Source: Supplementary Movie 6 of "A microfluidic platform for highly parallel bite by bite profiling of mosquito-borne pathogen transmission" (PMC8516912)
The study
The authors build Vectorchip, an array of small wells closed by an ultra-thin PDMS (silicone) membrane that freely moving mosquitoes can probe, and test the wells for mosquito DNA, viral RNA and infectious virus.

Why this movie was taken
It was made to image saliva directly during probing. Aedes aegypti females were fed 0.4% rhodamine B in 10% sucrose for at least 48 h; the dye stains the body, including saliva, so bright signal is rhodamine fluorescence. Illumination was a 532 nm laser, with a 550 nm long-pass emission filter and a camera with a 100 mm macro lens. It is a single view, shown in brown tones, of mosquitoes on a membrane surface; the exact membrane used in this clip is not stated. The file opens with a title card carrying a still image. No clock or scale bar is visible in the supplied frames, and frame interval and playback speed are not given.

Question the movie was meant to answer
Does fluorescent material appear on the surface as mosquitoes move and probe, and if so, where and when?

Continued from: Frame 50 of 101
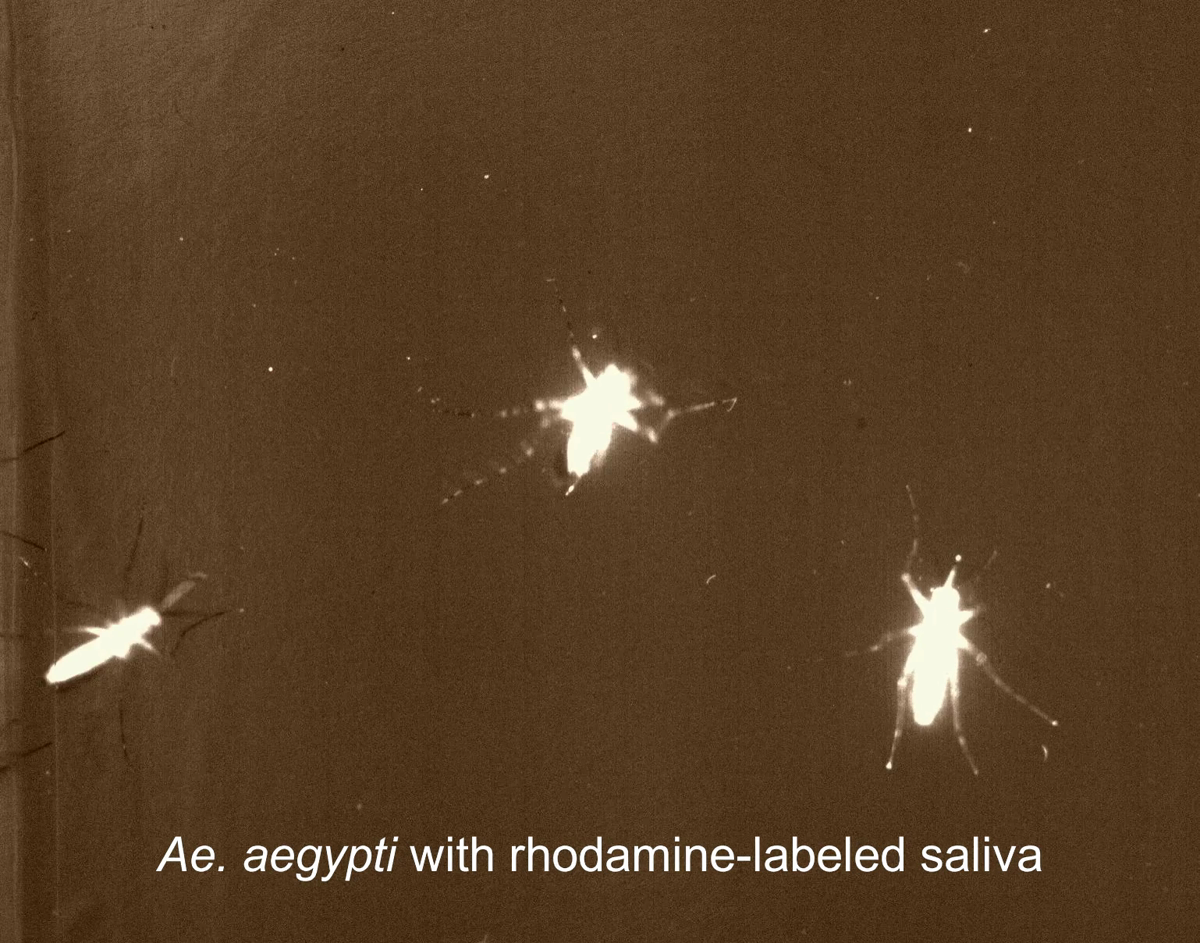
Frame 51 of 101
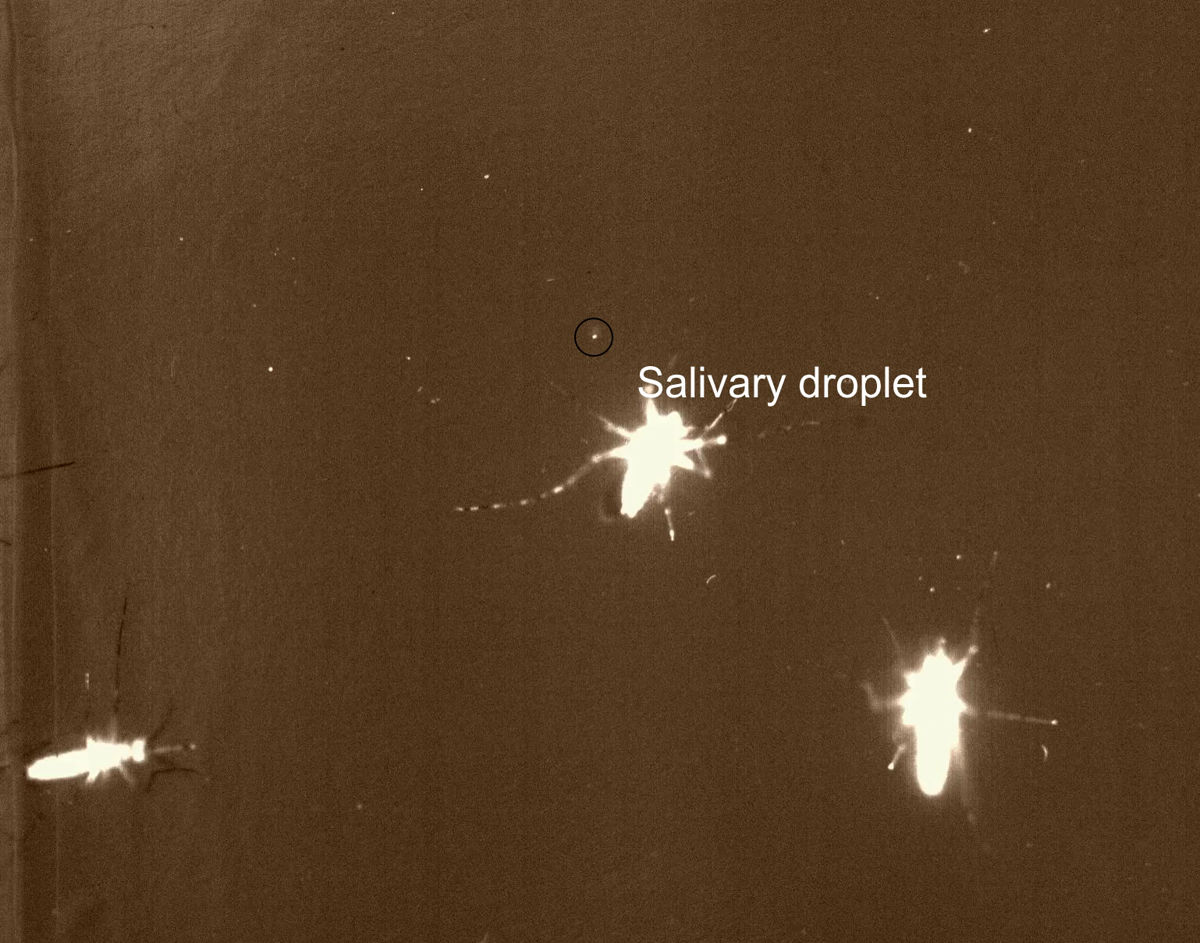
The third female has very probably deposited saliva where she probed. She has backed well away and turned, yet the compact point stays at the spot her tip held and her head later covered, so it is no longer plausible as a tip she still carries. The authors now circle it as a salivary droplet, which is their interpretation; the dye itself does not identify saliva chemically.

The newest arrival has probably left three. As she backs off, she exposes a dot where her tip had just rested, together with the two from her earlier touches. All three lie on membrane that was blank before she landed. The middle one, from her briefest touch, is much the faintest, which suggests that longer contact releases or transfers more dye, although three touches are few.

The deposits stay compact, as expected of tiny volumes left at a mouthpart tip. The bright-bodied female at the margin turns and walks without visibly marking the membrane.

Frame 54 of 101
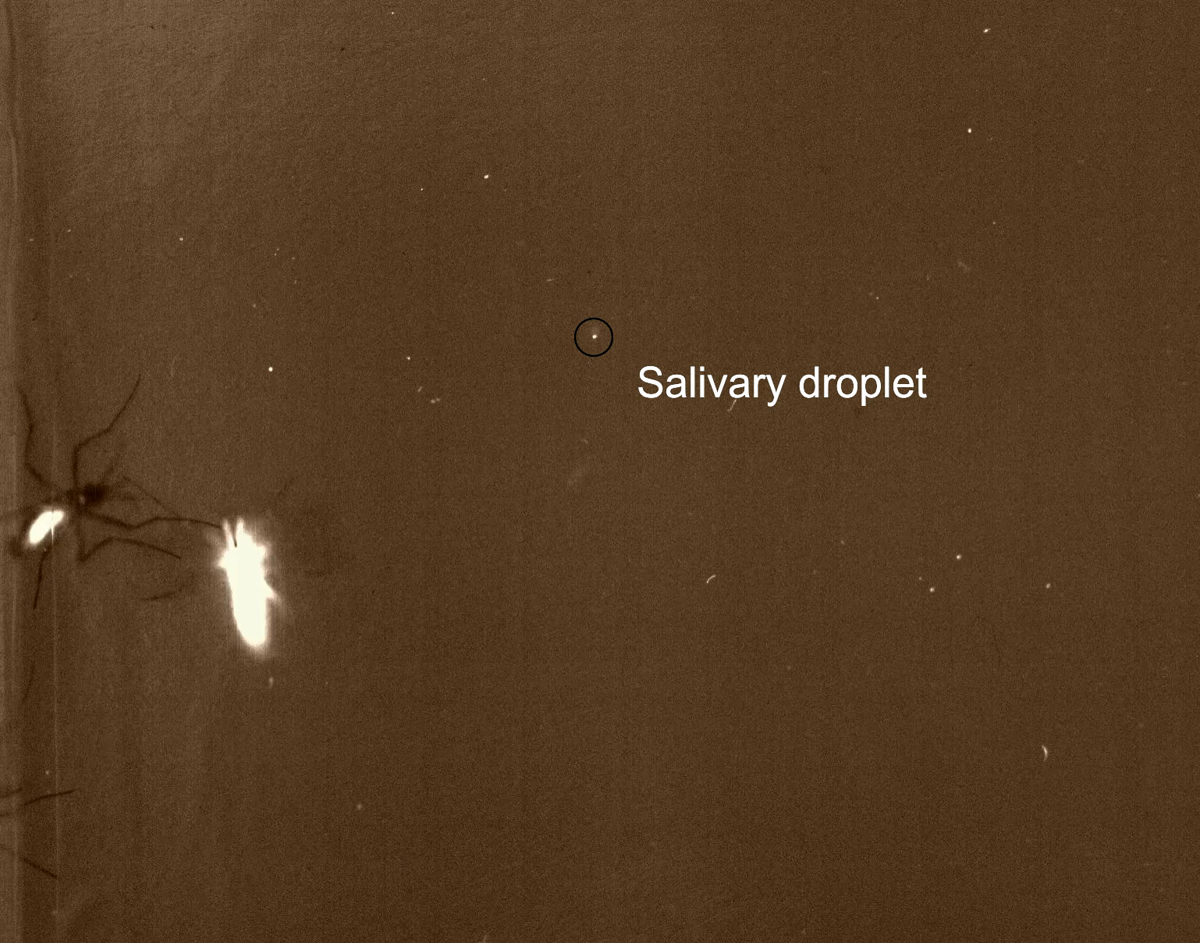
The females that probed have gone, and their probable saliva stays behind. The third female backs farther away and turns, her legs blurred as if lifting off, then leaves. The circled droplet holds its place and compact form with no mosquito near it. The newest arrival's three dots also persist, so these are not glowing mouthparts. No obvious fresh dot marks where either female's body or feet had been, which again favours release at the proboscis over smearing from stained cuticle.

A mosquito with dark legs, head and thorax but a small brilliant patch in its abdomen moves at the margin, its dye probably confined to sugar meal in the gut or crop. Its saliva may carry little dye, so a lack of spots would not prove a lack of salivation. A strongly stained mosquito now appears beside it, blurred as if landing, with no testable deposit.

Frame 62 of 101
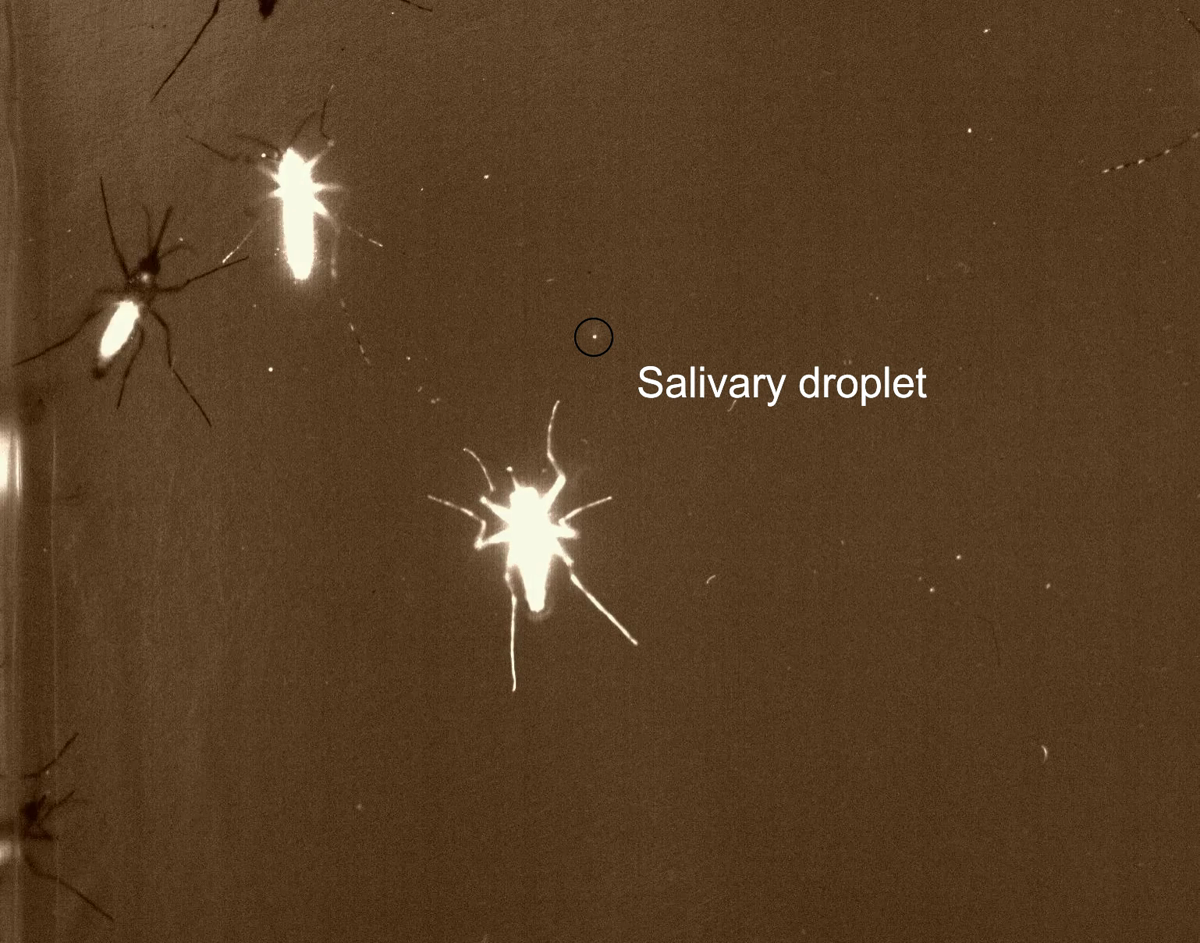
A strongly stained female has probably begun probing just beyond the circled droplet. She settles after a blurred flight by a bright mosquito, probably herself, then holds her legs and body almost still, with a bright point fixed ahead of her head on membrane that was blank before. That steadiness fits mouthparts resting on one spot, but she could simply be standing; piercing and release stay untested until she lifts her tip. The circled droplet and the other three recent deposits persist.

The dark-legged mosquito walks along the margin and turns without leaving a visible dot. Its abdomen is brilliant in front but dark at the tip, as expected of dye in sugar meal rather than cuticle. A small bright spot near the front of its thorax means I was too strict in confining its dye to the abdomen: the spot could be foregut, salivary glands or thin neck cuticle. Another bright female has just arrived nearby. A point beside her head lies on membrane that was blank a frame earlier, so it is probably her proboscis tip, turned aside.

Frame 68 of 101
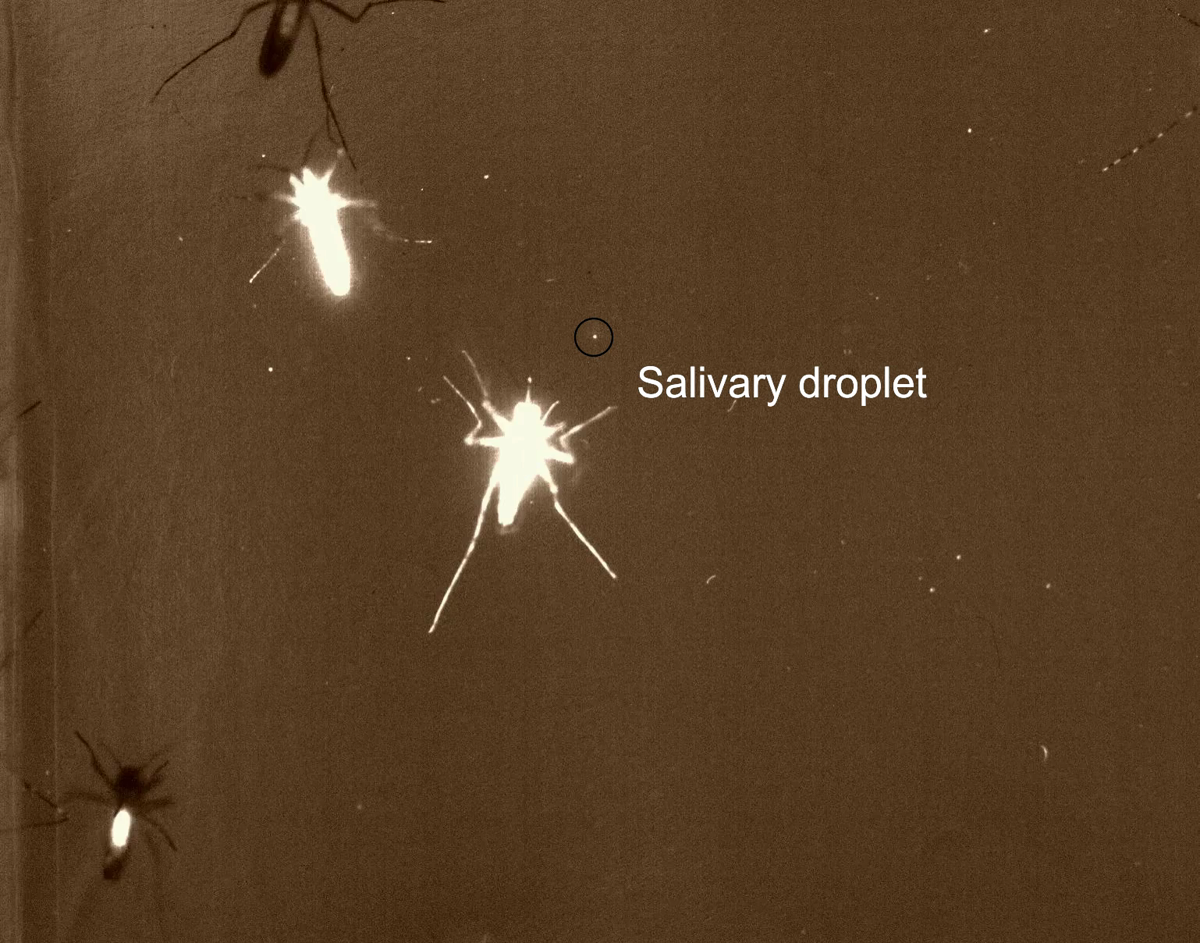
The strongly stained female has probably left two small deposits of saliva. She lifts her tip from its long rest, and a faint dot stays behind; she touches down again almost beside it, and a second faint dot remains as she lifts once more. Both lie on membrane that was blank before she came. Then a hind leg sweeps and her body advances about a head-and-thorax length, carrying her bright labium tip to a new place. The dots are much fainter than her glowing tip, so most of that brightness is stained labella. She moves just after the dark-legged mosquito turns toward her. That could be disturbance, but no contact is seen.

The bright female near the margin has probably deposited too. Her extended proboscis touches one spot for most of the interval; she then pivots and draws it back, and a compact dot stays exactly there.

The dark-legged mosquito walks inward, turns, and leaves no obvious new dot. Another, with only a small bright abdominal patch, walks in from the margin, showing again how unevenly dye loads these insects. The circled droplet persists unchanged.

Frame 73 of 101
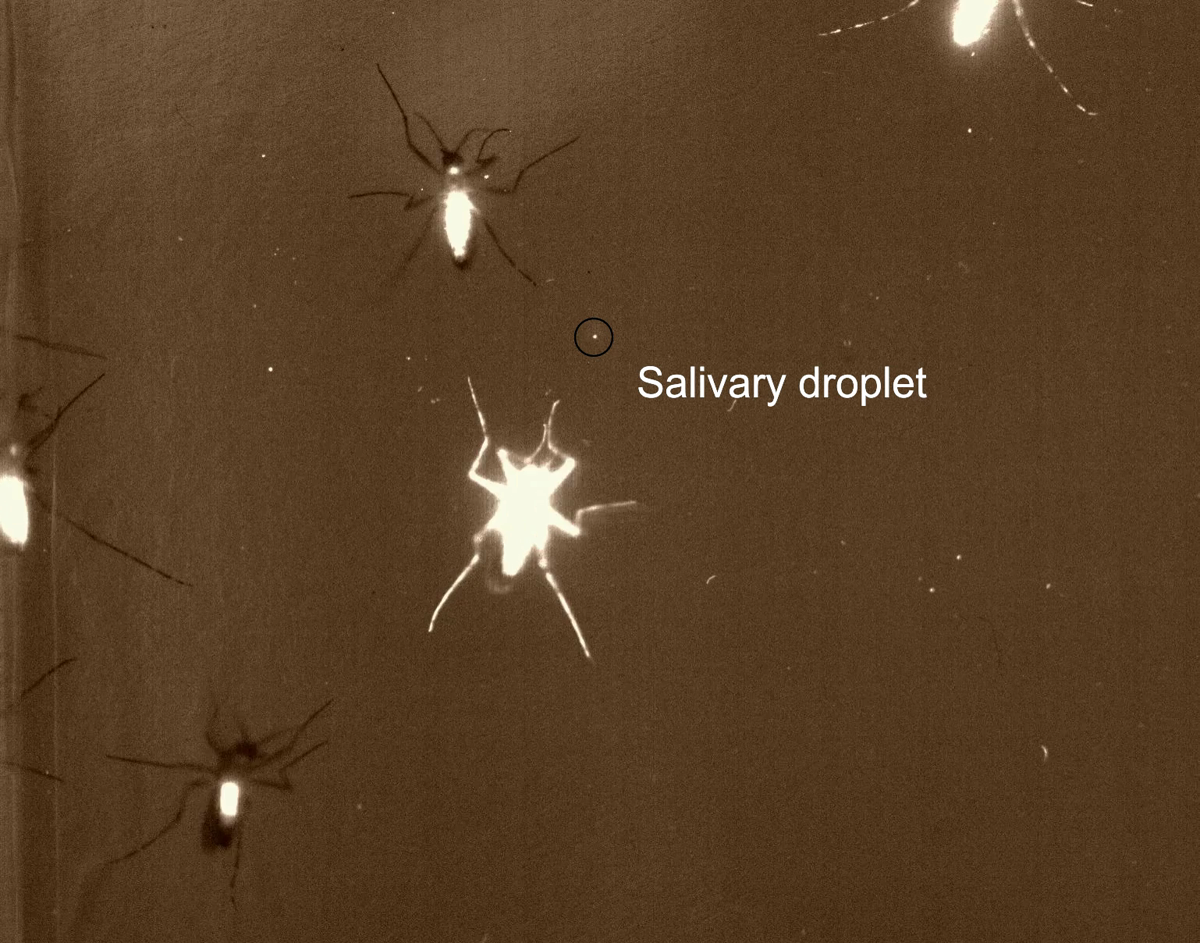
The strongly stained female samples a further spot and probably leaves a trace there. The bright point ahead of her head shifts with her, then rests on a new place and returns to it. When she sweeps a foreleg and backs away by roughly a thorax length, a faint speck stays where the tip had rested, on membrane that was blank before. The speck is far dimmer than the tip, so most of the glow was the stained labella she carries; a tiny release of saliva and dye wiped off the labella would look alike. The foreleg sweep coincides with another mosquito settling ahead of her. Disturbance could explain the retreat, but no contact is seen. Her two earlier dots are partly hidden by her body.

The bright female near the margin has left, and her dot stays put, which confirms a deposit on the membrane rather than a tip she carries.

The newcomer combines a brilliant abdomen with a small bright spot at the front of its thorax, again suggesting uneven internal dye; the dot beside it predates its arrival. The mosquito with the small abdominal patch walks farther in without visibly marking the surface, and the circled droplet persists.

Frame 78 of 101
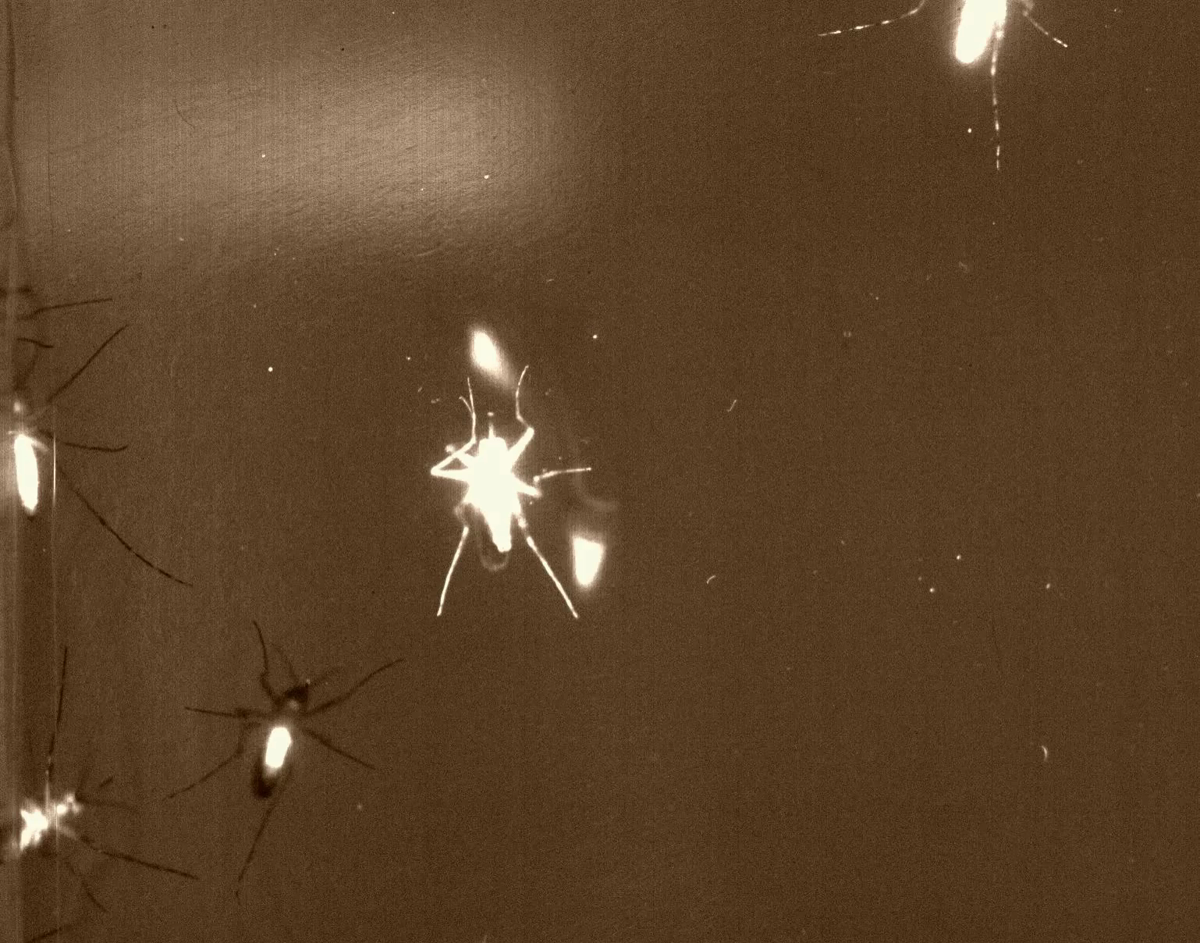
The strongly stained female touches the membrane again and probably leaves another faint trace. A bright point ahead of her head briefly holds its place while she lifts a foreleg. She then swings her body aside and steps forward, and a faint speck stays where the point had rested; the spot was blank before. Her two first dots, uncovered while her tip rested there, had also kept their places. The point reappears at the end of a short, exposed proboscis, so she carries a stained labium tip that marks the surface only weakly at each touch. Piercing remains unproven, and dye transferred from the labella is an alternative to released saliva.

The mosquito with the bright thoracic spot turns sharply, then leaves. The dot beside it, which predates it, persists alone. The two large, soft-edged patches now near the stained female are probably abdomens of flying mosquitoes, perhaps including the one that left, or one insect caught twice in an exposure. They are far too large for saliva.

The mosquito with the small abdominal patch walks inward without visibly marking the membrane. The circled droplet persists after its label is removed, with no visible spreading.

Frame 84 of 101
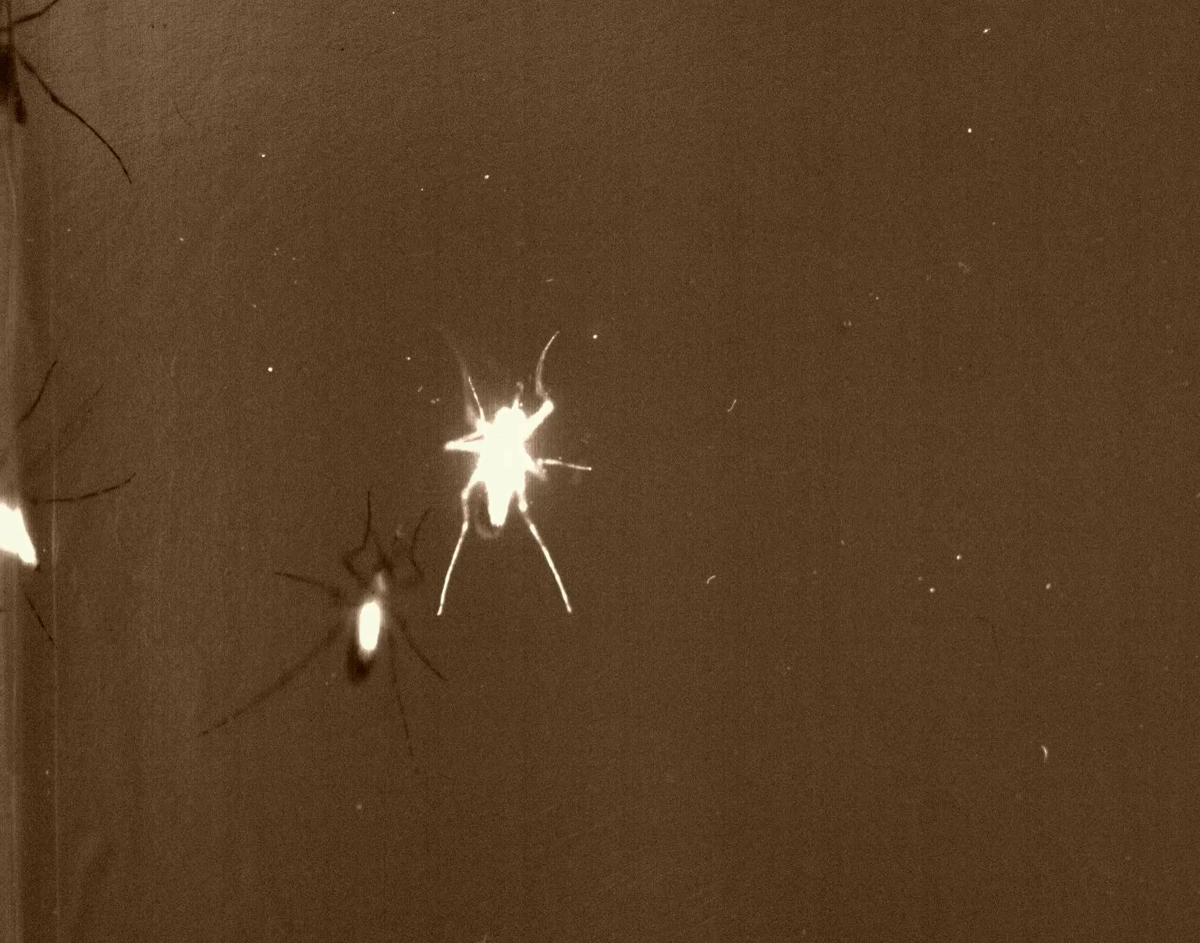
The strongly stained female probes again and probably leaves saliva. Her tip touches one spot briefly, then rests on a second just beside it for about half the interval while her forelegs sweep and her middle and hind feet stay nearly planted. When she lifts the tip and edges forward, a dot stays at that second spot, just in front of her head, on membrane that was blank before. From other work, the feet carry taste hairs, so the leg sweeps could test the surface, though foreleg cleaning would look similar.

The mosquito with the small abdominal patch also touches the surface. A small bright point ahead of its head holds one place, then a faint speck stays there as it walks up close behind the stained female. Dye was thus available at its mouthparts although its thorax looks dark, which weakens my idea that its saliva would go unseen. The stained female's foreleg movements began before this advance, so it did not trigger them.

A bright female at the margin leaves, exposing a small dot where her abdomen had been. It may be excreta, saliva or older debris, as its deposition was not seen. The earlier deposits persist unchanged.

